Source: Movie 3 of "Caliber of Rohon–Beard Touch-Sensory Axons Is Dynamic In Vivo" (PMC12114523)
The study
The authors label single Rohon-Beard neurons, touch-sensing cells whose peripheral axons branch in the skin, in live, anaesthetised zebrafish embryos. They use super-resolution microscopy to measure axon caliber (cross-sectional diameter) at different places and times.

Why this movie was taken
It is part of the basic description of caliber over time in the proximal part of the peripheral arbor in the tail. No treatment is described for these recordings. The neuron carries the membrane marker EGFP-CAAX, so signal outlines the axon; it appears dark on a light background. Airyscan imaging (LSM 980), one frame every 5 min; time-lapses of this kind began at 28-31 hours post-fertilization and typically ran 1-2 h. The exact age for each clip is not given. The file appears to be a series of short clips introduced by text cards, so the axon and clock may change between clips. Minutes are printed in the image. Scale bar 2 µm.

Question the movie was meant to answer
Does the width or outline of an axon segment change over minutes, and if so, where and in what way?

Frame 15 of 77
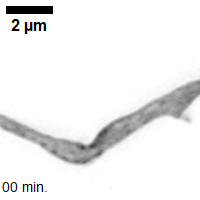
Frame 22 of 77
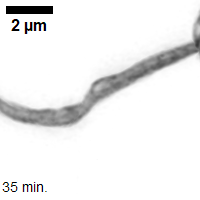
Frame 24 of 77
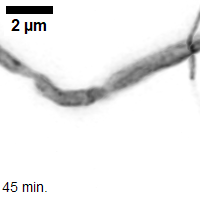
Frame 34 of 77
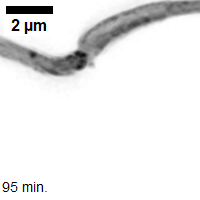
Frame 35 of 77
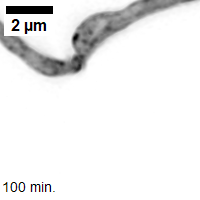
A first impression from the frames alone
The swelling looks like a pale side pocket on a shaft that keeps its course. Frames: at 5, 35 and 90-95 min a pale area bounded by EGFP-CAAX lies only on the inner side of the bend, while a darker strip continues along the other edge with little deviation. Internal lines appear to divide pocket from strip at 5 and 35 min. Established: membrane blebs form where membrane or cortex locally gives way, and they swell and retract within minutes or less. Inference: the axon may keep a bundled, organelle-rich core and inflate a fluid pocket beside it, instead of dilating radially. Caliber would then change without the cytoskeletal core changing, and a single width would mix two compartments.

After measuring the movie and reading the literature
Axon swelling bulges from one side only
In one touch-sensing axon of a live zebrafish a swelling briefly bulged from one side while the opposite edge stayed straight, but the images do not show a pale fluid pocket beside an unchanged inner core.

What failed comes first. The first reader proposed a pale side pocket on a shaft that keeps its course, seen at four times. The pale pocket is not a consistent structure. Inner-side paleness does not follow swelling over 21 frames (Spearman -0.09); it appears at 30 and 50 min with little swelling, and at 95 min it runs on down the shaft. The steady strip fails late on: at 75, 85, 90 and 100 min the outer edge arches with the inner one, and at 95 min there is no clear swelling.

What survives is one lopsided inflation. At 5 min the axon widens to about 1.2 µm, roughly double its width on either side; the inner edge moves out 0.6 µm and the outer edge 0.01-0.04. At 10 min the figures are 0.4-0.5 and about zero. A frame with no swelling gives zero on both sides. In a census of every frame, 14 of 21 are swollen, and 9 of those 14 score as one-sided, 1 as two-sided and 4 as arching. That count flatters the claim: these are repeats of one site, and the inner notch at the kink alone scores as one-sided. Measured from the shaft beyond, only 5 and 10 min stand out clearly.

Movie 2 holds one comparable swelling. It is one-sided in 2 of 5 frames, then more two-sided. Its bright puncta lie near the straight edge in frame 2, hinting at a track there, whereas in the present clip puncta lie inside the bulge. Its pointed shape could also be the base of a branch. In the travelling-pearl clip 6 of 10 small widenings were mainly one-sided, near the limit of resolution.

The likeliest reading of the early event is an eccentric varicosity, a tube expanding where it is least held; bending at the kink explains much of the end of the clip. Restraint by skin is inferred. Whether a microtubule core is preserved is untested: it needs z-stack cross-sections with microtubule and cytoplasmic markers.

The paper shows this event in Fig. 5B as focal inflation and deflation and notes the puncta. Its line scans report one width. I found no comment on sidedness. Cryo-ET of cultured axons had already found varicosities on an axon's unrestricted side, with the microtubule number unchanged. What is left is small: one clear event, and one in a second movie, in which such a lopsided swelling is seen to come and go in living skin.

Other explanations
1. Pocket beside a preserved microtubule/organelle core (first reader), about 12%. For: straight outer edge in 1 event; in Movie 2 frame 2 both bright puncta lie near the straight edge (0.84-0.86 of the width). Against: in Movie 3 puncta lie in the bulge; paleness does not follow swelling. The deciding markers (microtubules, F-actin, cytoplasm) were not imaged: untested, not refuted.
2. Buckling or folding at the kink seen in projection, about 23% overall, and the likeliest account of 75-100 min. For: outer edge arches in 4 of 14 swollen frames; S-shaped axon. Against: at 5 min width doubles with a straight outer edge.
3. Base of a nascent or retracting side branch, about 10%. For: the Movie 2 swelling is pointed and triangular; a spur stands on the same axon at 0 min. Against: the 5 min bulge is rounded with no tip.
4. Membrane bleb with detached cortex, under 5%. Puncta are inside, and 5 min frames cannot show bleb kinetics.
5. Artefact of motion or projection. A pale double edge at 25 min suggests movement during a stack. Against for 5-10 min: clean outlines, same result at several thresholds. A wide membrane-labelled tube looks paler in its middle anyway (established optics).

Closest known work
Nearest: PMC9406316 (passages opened). Cultured CNS axons, cryo-ET: varicosities only where unsupported, 'the unrestricted side of an axon could still form a varicosity', same microtubule number as the adjoining shaft, often more organelles. Same: sided swelling beside an intact track. Left as new: only that a sided swelling comes and goes within minutes in living skin, in 1 event here and 1 in Movie 2; no track was imaged.
PMC12114523 (source, opened in part): same event named and figured; sidedness not described in what I read.
PMC11706780 (passages opened): pearls shaped by membrane mechanics and myosin II; sidedness not found.
PMC7886671 (passages opened): rapid reversible varicosities under mechanical stress; sidedness not found.
PMC7105375 (passages opened): actomyosin rings control axon diameter; one-sided change not found.
PMC6450671 (passages opened): skin ensheathment of these axons; one-sided swelling not found.
PMC6391022 (abstract only): blebs filled by cytoplasmic inflow in zebrafish germ cells; a different cell.

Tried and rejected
Automatic neck finder chose wrong necks in some frames (60, 80 min); its neck values are unused. The distal-shaft line misleads where the axon curves (90-100 min); the chord is inflated by arching and by the kink's notch; both are therefore reported. Automatic row choice failed in Movie 2 frame 1; redone by hand, and its higher-threshold trace broke up, as did frame 4's. Spot detection also picks up wall speckle, so no puncta counts are claimed. Paleness as a pocket marker was tested and rejected. Travelling-pearl widenings are too small and too few to count as independent support. Another clip has a 0.12-0.19 µm one-sided bulge beside a narrow point, also small.

